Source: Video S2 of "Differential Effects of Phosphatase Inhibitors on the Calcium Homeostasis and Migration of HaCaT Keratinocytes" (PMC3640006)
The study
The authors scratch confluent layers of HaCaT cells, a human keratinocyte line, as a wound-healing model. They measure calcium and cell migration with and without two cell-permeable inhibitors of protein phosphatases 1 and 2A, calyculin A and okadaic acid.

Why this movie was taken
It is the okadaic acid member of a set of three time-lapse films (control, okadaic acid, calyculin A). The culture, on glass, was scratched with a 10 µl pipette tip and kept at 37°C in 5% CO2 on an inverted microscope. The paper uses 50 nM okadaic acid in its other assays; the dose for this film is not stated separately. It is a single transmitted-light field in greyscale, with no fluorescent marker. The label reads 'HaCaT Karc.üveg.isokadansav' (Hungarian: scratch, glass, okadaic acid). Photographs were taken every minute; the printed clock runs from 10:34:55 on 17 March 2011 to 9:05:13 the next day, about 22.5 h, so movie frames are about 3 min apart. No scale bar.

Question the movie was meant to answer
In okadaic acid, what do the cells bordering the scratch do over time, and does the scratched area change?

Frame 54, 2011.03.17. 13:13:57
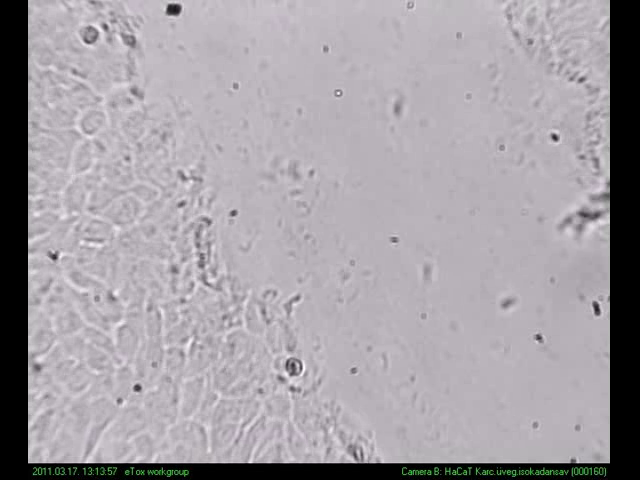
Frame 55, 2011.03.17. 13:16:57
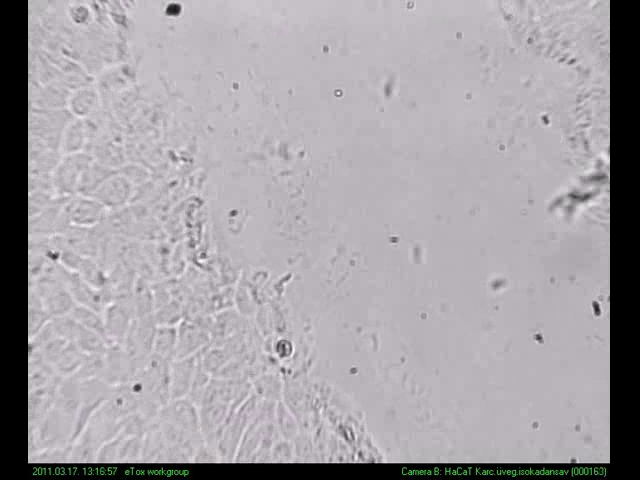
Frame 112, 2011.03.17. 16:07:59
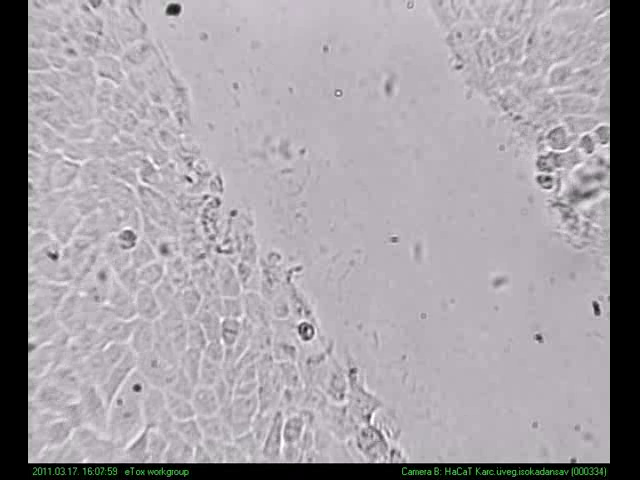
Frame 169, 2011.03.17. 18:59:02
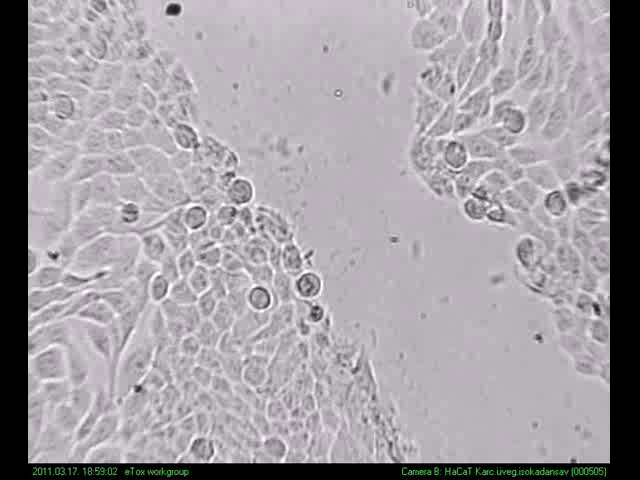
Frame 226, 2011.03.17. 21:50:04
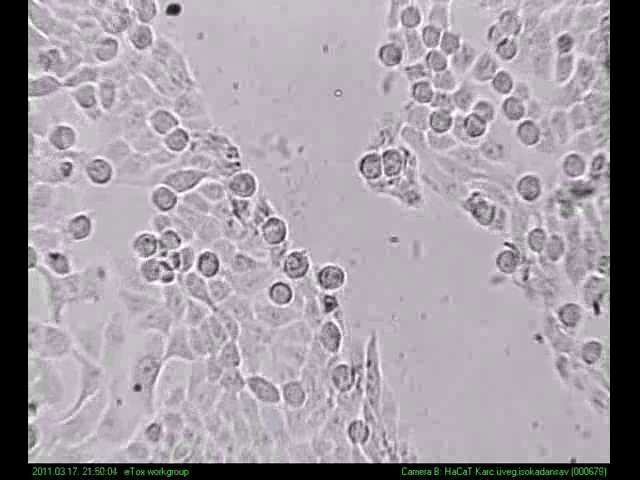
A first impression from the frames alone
Interior tissue reverses direction and pulls away from a front that is still holding, around the time mass rounding starts. The compact, probably dying body can serve as a passive tracer. It drifts toward the wound until about frame 154 (about 18:14), then turns and moves steadily away from the wound and along the sheet until about frame 219. Over the same period the marked cell on the near front keeps its place or creeps outward, so the spacing between them grows by roughly half on the contact sheets. Optical dirt next to the tracer stays put, and the front marker does not share the movement, so this is not a stage shift. Smooth areas and long strands appear between the two. The notes recorded only the woundward drift. Inference: the sheet behind the front is retracting and stretching before most cells round, so mechanical failure may begin in the interior as a reversal of tissue flow, and rounding may follow it.

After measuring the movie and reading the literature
Drugged skin-cell sheet pulls apart behind its edge
In one film of okadaic-acid-treated skin cells, part of the sheet behind a wound edge that stays in place slides along that edge and then partly moves away from it, while another part of the same sheet still heads for the wound, and gaps open soon after.

Two limits first. The claim that tissue reversal comes before rounding did not hold up: in five blocks of the near sheet where both could be dated, backward flow came first in three and rounding in two, and two more blocks rounded without flowing backward. And the cause cannot be tested: there is one okadaic acid film, and no force or junction readout.

The observation itself is real. The dark body moves woundward until about frame 155-160, slides about 100 px along the sheet by frame 219, and loses about 37 px of woundward position, mostly after frame 185. The marked edge cell does not retreat, and their distance grows by 58%. Residues in the wound move only once, by about 3 px at frame 128, so the stage is not responsible.

The body is not alone. In five windows between frames 160 and 219, 82-99% of motion vectors around it share its direction, though more slowly. On a grid of overlapping patches, 88 of 88 deep upper points slide up the edge between frames 154 and 186, while 107 of 155 deep lower points still go woundward and 0 of 61 front points retreat. Only 27 of the 88 move away from the wound then; by frames 186-216 it is 48 of 82. So this is a regional divergence, first along the edge and then partly away from it. Smooth gaps become measurable by about frame 196.

Several results speak against a simple pull. The upper region had slid the opposite way just before (86 of 114 points), the backward share falls again after frame 218, and the far sheet of the same film keeps mean woundward flow until about frame 224. In the control, 0-9% of points go backward until closure. The calyculin A near sheet shows 0-5%, but its far sheet reaches 35-40% late.

I favour uneven contraction of a connected sheet that stretches and tears toward later clumps (58%), over sloshing (22%) or flow driven by rounding (17%). What is seen is the divergence, the lengthened cells and the gaps; the mechanism is inferred.

The source paper reports failed closure and lost contacts, and Fig 5 shows the holes, but no flow. The nearest opened paper describes contractile hole opening and retraction in smooth muscle sheets; rounding under okadaic acid is known. What is left is a modest new case of a known kind, in one film.

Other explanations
(1) Swirling or sloshing of a crowded sheet that has lost its woundward drive, about 22%. For: down-edge then up-edge motion of the same region (86 of 114, then 88 of 88), backward spell at about frames 112-144, partial recovery after 218. Against: gaps open and persist; in the control only 0-9% of points go backward before closure.
(2) Rounding cells drive the flow, about 17%. For: rounding is already rising at the turn and precedes backward flow in 2 of 5 datable blocks. Against: only about 2 rounded bodies within 80 px of the tracer at frame 156, and motion spans much more tissue.
(3) Debris rolling on the sheet, about 2%. Neighbours agree in direction, though the tracer runs faster, so some slip is possible.
(4) Stage or focus shift, under 1%: wound residues are still.
(5) Identity switch of the tracer, about 1%: continuous by eye, and the many-point tracks give the same sliding.

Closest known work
Nearest opened: PMC10008632 (passages). Smooth muscle sheets on glass: contractility opens a hole, PIV shows cells pulling in opposite directions, cells over it are stretched, tissue retracts into aggregates. Same: divergence, stretching, opening, clumping. Differs: no drug, no wound, other cell type. Left as new here: only the description of such divergence, behind a wound edge that stays in place, in one okadaic-acid-treated keratinocyte film.
PMC3721204 (passages): 400 nM okadaic acid in SH-SY5Y cells gives retraction fibres, rounding and detachment within about an hour. Same: retraction, rounding. Differs: no tissue flow, higher dose, faster. Its reference list names Serres 1997 on contact loss in human epidermal cells with these inhibitors (not opened).
PMC3167843 (abstract only): epithelial sheets retract when contacts are cut. Differs: no drug.
Perez-Gonzalez 2019 and Douezan 2012 seen only as references; not opened.

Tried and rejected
First template track started 15-20 px off the objects; discarded and redone. Fixed dirt rejected as stage reference; one dirt track drifted and was not used. Per-frame fitted edge unstable, so a check depth bins are not relied on; a fixed edge line was used, so depth is approximate. Frame-128 jump excluded from PIV in checks. The 130-154 and later tracks in a check start after it. Residue test failed once and was rerun. The calyculin A window missing in a check was run in a check.

Results against the reading: rounding first in 2 of 5 datable blocks and 2 blocks rounding without backward flow; opposite sliding just before the turn (86 of 114); only 27 of 88 upper points away at the turn; a few front points do retreat later (7 of 71, 5 of 87); tracer faster than neighbours and disagreeing with them after frame 220; partial recovery of woundward flow after 218; far sheet of the same film keeps mean woundward flow until about frame 224; calyculin A far sheet 35-40% away late. Literature searches found no report of this flow, but cover only titles and abstracts of open papers.

